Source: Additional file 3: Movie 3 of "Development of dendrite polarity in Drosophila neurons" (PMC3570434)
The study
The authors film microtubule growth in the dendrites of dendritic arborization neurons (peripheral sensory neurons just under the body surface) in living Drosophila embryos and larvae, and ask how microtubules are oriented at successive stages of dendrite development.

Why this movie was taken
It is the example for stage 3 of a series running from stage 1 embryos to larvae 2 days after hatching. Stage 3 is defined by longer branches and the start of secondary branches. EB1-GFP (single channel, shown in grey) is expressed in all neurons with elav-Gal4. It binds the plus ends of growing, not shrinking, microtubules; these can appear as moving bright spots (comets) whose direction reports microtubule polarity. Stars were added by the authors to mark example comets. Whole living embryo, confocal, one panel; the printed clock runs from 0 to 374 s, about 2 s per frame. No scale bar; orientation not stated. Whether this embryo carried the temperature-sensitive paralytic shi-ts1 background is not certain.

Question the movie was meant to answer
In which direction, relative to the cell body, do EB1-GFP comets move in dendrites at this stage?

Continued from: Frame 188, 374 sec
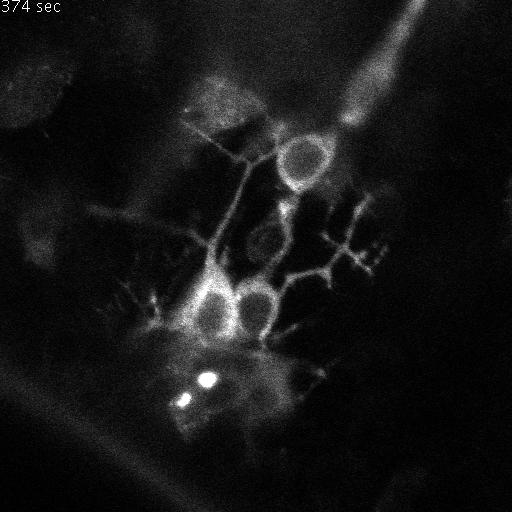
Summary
Sensory neurons in a living embryo are extending branched dendrites, and microtubules add tubulin inside them. EB1-GFP binds growing plus ends, so a moving comet reports microtubule polarity, which decides whether kinesin or dynein carries cargo outward. Much EB1-GFP is diffuse, but many comets can be followed, at roughly one to one and a half soma widths per minute.

Starred comets run outward in the right-hand dendrite (0–18 s) and in the left neuron's long branch (352–358 s), and inward beside the neighbouring soma in the right-hand dendrite (134–146 s) and along the left long branch (148–166 s). The last of these crosses the branch and passes through the fork into its neuron's trunk. Unstarred comets move both ways for much of the movie. Puncta rearrange in the upper cells, suggesting growth within cell bodies.

The tissue jumps at 206–208 s, partly through depth, and largely recovers by 220 s. A larger displacement at 230–242 s, probably muscle contraction, carries the cluster away and back. The same main forks remain at 374 s. Most twig changes coincide with depth shifts, so the movie shows no clear branch growth or retraction.

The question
The movie answers it for these neurons: comets move both away from and toward the cell body, often in the same branch, so microtubule polarity is mixed at stage 3. Of about twenty tracks, roughly half run each way. Beyond the first bend of the right-hand dendrite most run outward, for example at 0–48, 58–106 and 286–310 s; in the left neuron most run inward. Beside the soma, where the right-hand dendrite joins its cell body is hidden, so directions there assume it joins at its base. Later work describes immature fly dendrites as mixed and only gradually becoming minus-end-out (PMC7067398), which agrees. One cluster cannot give the proportion for the stage; that needs unbiased counts from many neurons. Frames around 208 s and 230–242 s are unusable because tissue movement masks growth.

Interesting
1. The distal right-hand twigs show mainly outward comets, while the left neuron shows mainly inward ones. Neurons or branches may mature at different rates, or twigs may receive plus ends preferentially. Low confidence, because numbers are small. Counting comets by branch order and identified neuron at successive stages would test this.

2. EB1-GFP recurs at the basal twig junction of the right-hand dendrite (234, 246–255, 284–300 s), where one inward comet ends. In mature fly dendrites gamma-tubulin concentrates at branch points (PMC7067398), so nucleation there is possible, as are pausing and accumulation. Low confidence. Faster volumetric imaging with gamma-tubulin, then its knockdown, would test this.

3. Large EB1-GFP accumulations in the lower cell and along a neurite last throughout and travel with the tissue. That they are not single comets is fairly certain; their identity is not. The authors describe bright central cells in their later-stage movies as ciliated sensory neurons, so ciliary structures are possible, as are overexpression aggregates or stable bundles. Ciliary markers, endogenously tagged EB1 and photobleaching would separate these.

4. The displacement at 232–238 s looks like shear, but it rises and falls in the order the image lines run, and the cluster regains its length. It is therefore probably near-rigid movement distorted by scanning. The authors attribute ripples in their stage 5 movie to muscle contractions despite a paralytic allele, so contraction is likely here too. Co-imaging muscle calcium would confirm it.

